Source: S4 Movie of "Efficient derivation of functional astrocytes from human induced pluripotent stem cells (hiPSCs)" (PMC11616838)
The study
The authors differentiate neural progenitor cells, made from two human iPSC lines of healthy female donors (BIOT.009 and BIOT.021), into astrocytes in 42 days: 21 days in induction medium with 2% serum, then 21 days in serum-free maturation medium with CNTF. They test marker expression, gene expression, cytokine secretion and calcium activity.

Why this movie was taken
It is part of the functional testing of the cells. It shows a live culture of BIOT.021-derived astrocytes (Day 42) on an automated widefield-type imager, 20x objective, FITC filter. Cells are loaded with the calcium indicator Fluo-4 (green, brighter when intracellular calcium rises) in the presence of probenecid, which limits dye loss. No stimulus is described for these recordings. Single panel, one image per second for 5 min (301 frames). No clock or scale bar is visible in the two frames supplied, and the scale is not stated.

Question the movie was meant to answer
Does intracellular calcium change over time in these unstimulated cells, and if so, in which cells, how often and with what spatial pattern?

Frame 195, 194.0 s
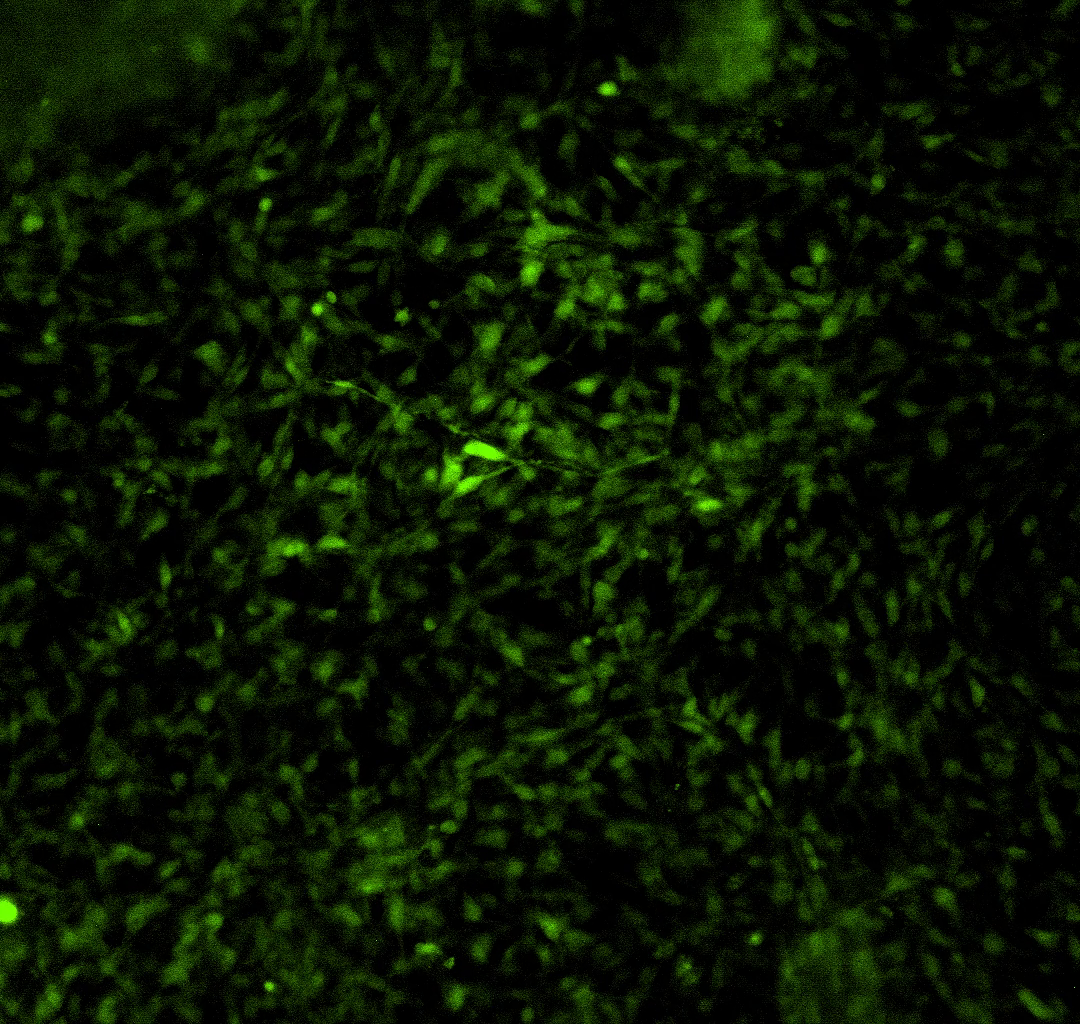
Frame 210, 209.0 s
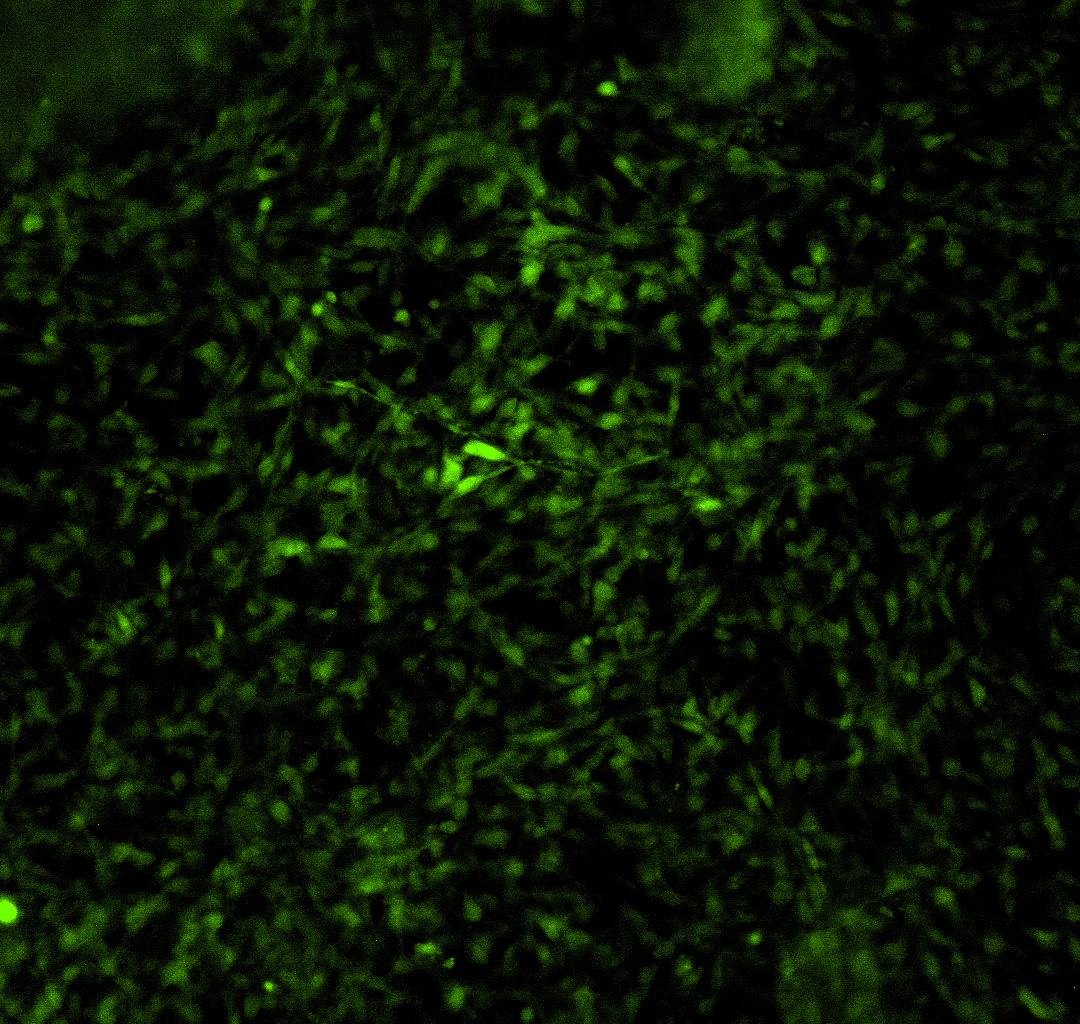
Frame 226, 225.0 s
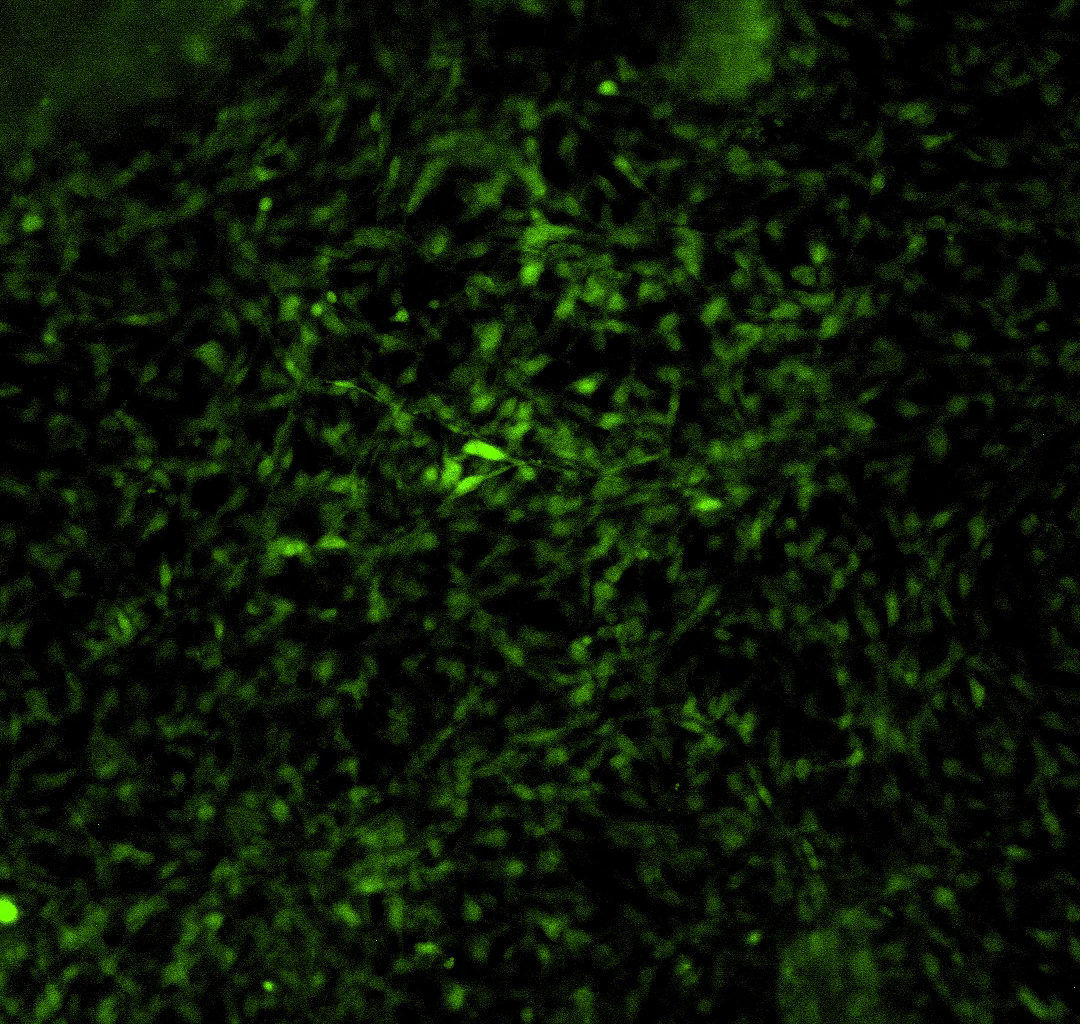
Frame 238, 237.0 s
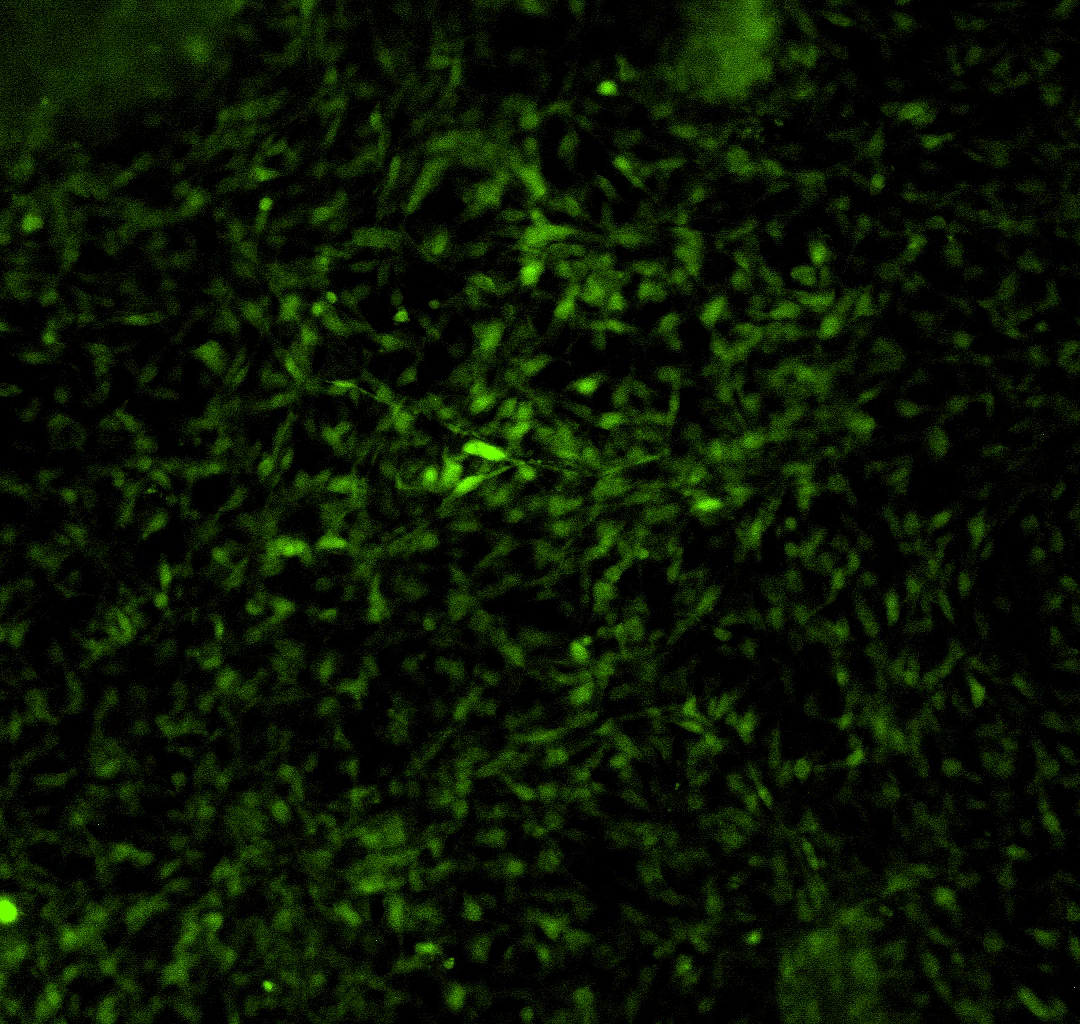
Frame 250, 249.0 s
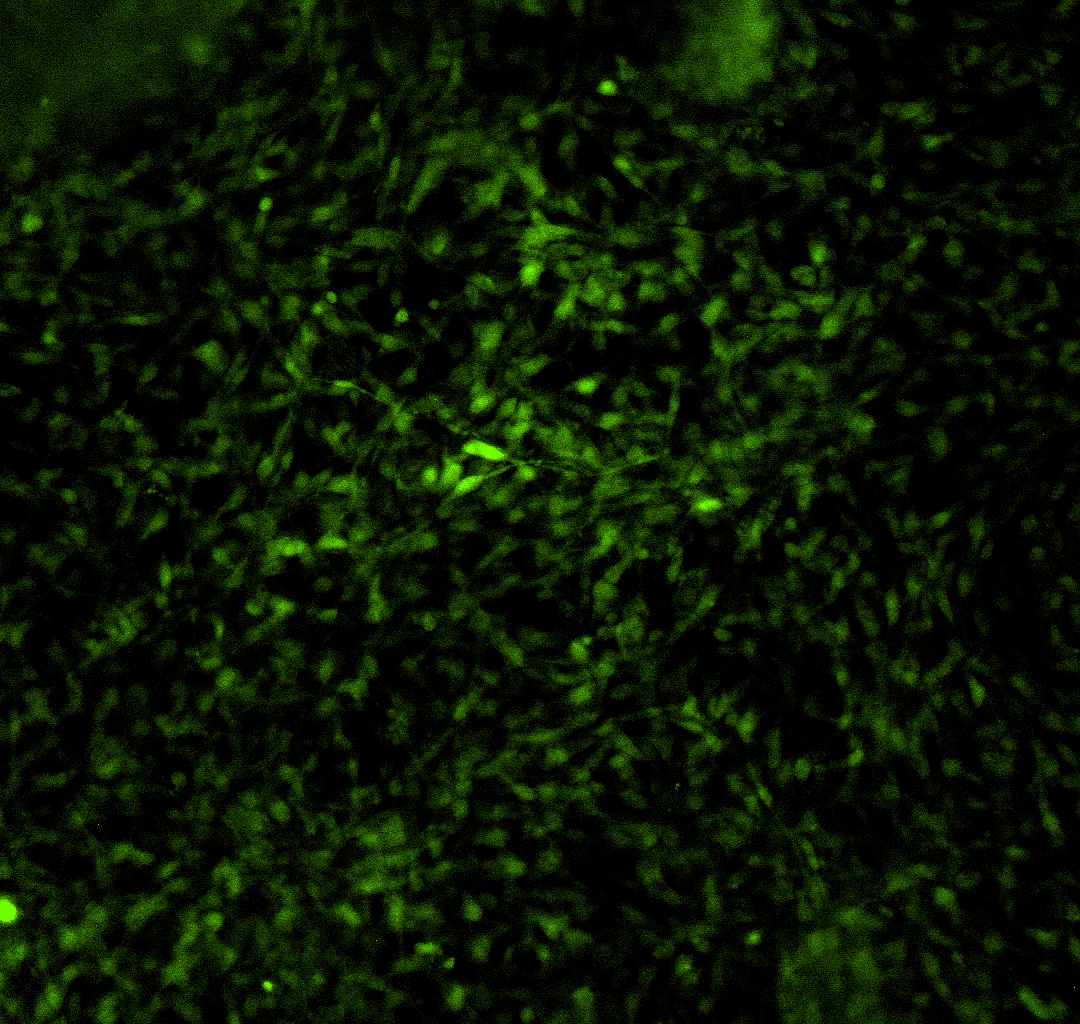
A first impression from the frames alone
Slow, clustered recruitment of the cells around the bright pair late in the recording. Seen: the cells around the pair become active one after another over about 90 s. The wedged cell climbs from about 175 s and stays raised. The convergence cell rises from about 217 s and the outer cell from about 222 s. A cell just above the upper bright body, not followed in the notes, looks brighter from about 249 to 274 s than it did earlier. The notes searched for waves with a 10 s pairing window, which would miss spread taking tens of seconds per cell. Inference: the pair may release ATP, glutamate or potassium that slowly raises excitability nearby, or these cells may share a coupled niche. The general late increase in activity is the main alternative.

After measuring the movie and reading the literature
Late brightening beside a bright pair looks ordinary
Four cells near a bright pair do brighten one after another late in the recording, but three of the four had already risen earlier, and neither their number nor their order stands out clearly from the slow spontaneous calcium activity seen across the same dish.

Limits first: whether the pair causes anything cannot be tested here, because there was no drug or ablation and the pair appears in one movie. The tests for one slow cluster are weak: distance order recovers 27% of injected spreads, and the field-wide lag test misses five injected clusters.

The sequence is real. All four named cells rise late, at 177, 213, 219 and 226 s, by 37-59 grey levels over noise under 2. Drift is at most 0.2 px, and the pair dims while they rise.

First-time recruitment is not supported. Three of four had risen earlier, as had 11 of 15 late-active cells within 90 px and 205 of 337 in the field. This is not universal: 40-60 px from the bodies, 4 of 7 late cells were new.

The place is not clearly special. Late-active fractions match random patches at 60 and 75 px (p=0.45, 0.25), with 0.08 at 90. Large absolute steps are in excess (p=0.001-0.015), but in dF/F the named cells are ordinary, and the excess is p=0.11-0.34 against random patches. Two matched tests stay nominal, 0.014 and 0.045, uncorrected. The enrichment test found every strong injected cluster.

Order follows distance from the centre at 75 px (rho 0.76, n=8, p=0.026) but not at 90, 120 or 150 px; from the nearest body it is 0.55 at 60 px (p=0.10) and fades. Convergence and outer cells, on opposite sides, start 6 s apart, about 40 s after the touching cell.

I narrowed one claim. The 97 s field interval is not by itself evidence of rhythm, as random placement gives 87 s. But the 86 of 1014 cells with three or more events are more regular than chance (CV 0.28 vs 0.45). The named cells have too few events to be called oscillators.

Late excess around bright cells appears in 1 of 5 other movies, S3, where early activity is raised too. In the main movie it is borderline (p=0.054). Cells 12-25 px apart start within 5 s more than chance, general short-range coupling or split cells.

The paper shows repeated spontaneous spikes at about 50 s, no spatial order. NT2-derived astrocytes oscillate spontaneously at 93 s. Inference: ordinary slow spontaneous activity, made conspicuous by bright cells; a weak local influence of the pair is not excluded.

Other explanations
1. Display effect of bright cells (a contributor to the above, about 50%). For: named cells are in the top 3-12% by absolute rise but at only the 36th-69th percentile from the top by dF/F. Against: the rises are real fluorescence changes.
2. Slow recruitment by the pair (about 10%). For: rho 0.76 at 75 px; late-minus-early p=0.014 in one matched test. Against: order is lost by 90-120 px; opposite-side cells nearly simultaneous; no visible trigger; median rho around 15 bright cells in the main movie -0.07. Tests needed: purinergic or gap-junction block, ablation, repeat recordings; none can be run here. Power: distance order recovers 27% of injected spreads; the field-wide 10-60 s lag test (real ratio 0.96, z -1.8) misses 5 injected slow clusters and detects 10 (z 2.9), so it cannot exclude one.
3. Shared niche or local coupling (about 12%). For: pairs 12-25 px apart start within 5 s more than chance (ratio 1.59, z 4.1), partly perhaps split cells. Against: seconds-scale and general, not tied to the pair.
4. Drift, focus or stray light (about 3%).

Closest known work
PMC3342170 (opened, passages), nearest: human NT2-derived astrocytes show spontaneous, regular calcium oscillations, mean interval 93.1 s. Same: slow repeated unstimulated rises in human stem-cell-type astrocytes. Differs: neuron co-cultures, and it also shows gap-junction and purinergic waves. Left as new: only the untested link to a bright pair.
PMC8239356 (opened, passages): spontaneous events in primary astrocytes spread to adjacent cells or stay local; a neighbour-event tool. Differs: no bright pair, primary cells.
PMC5640625 (opened, passages): mechanically evoked waves at 9-23 um/s. Differs: evoked, and much faster than a 50-90 s sequence.
PMC10547170 (listing only): ATP-mediated local communication after laser stimulation.

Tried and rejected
Drift and stray light: rejected. Random-patch and bright-patch nulls: mostly no excess, two nominal exceptions. 10-60 s lag test: no excess, but blind to 5 or fewer clusters. Distance order from centre and nearest body: nominal only near in, 27% power. Bright objects in the main movie: late 0.349 vs field 0.289, p=0.054, early equal; borderline against my reading. Interval match as evidence of rhythm: dropped, since random placement gives 87 s. S5 and S6: no late excess (p=0.72, 0.84). One peak-detection scheme was used; onsets after about 275 s are truncated.

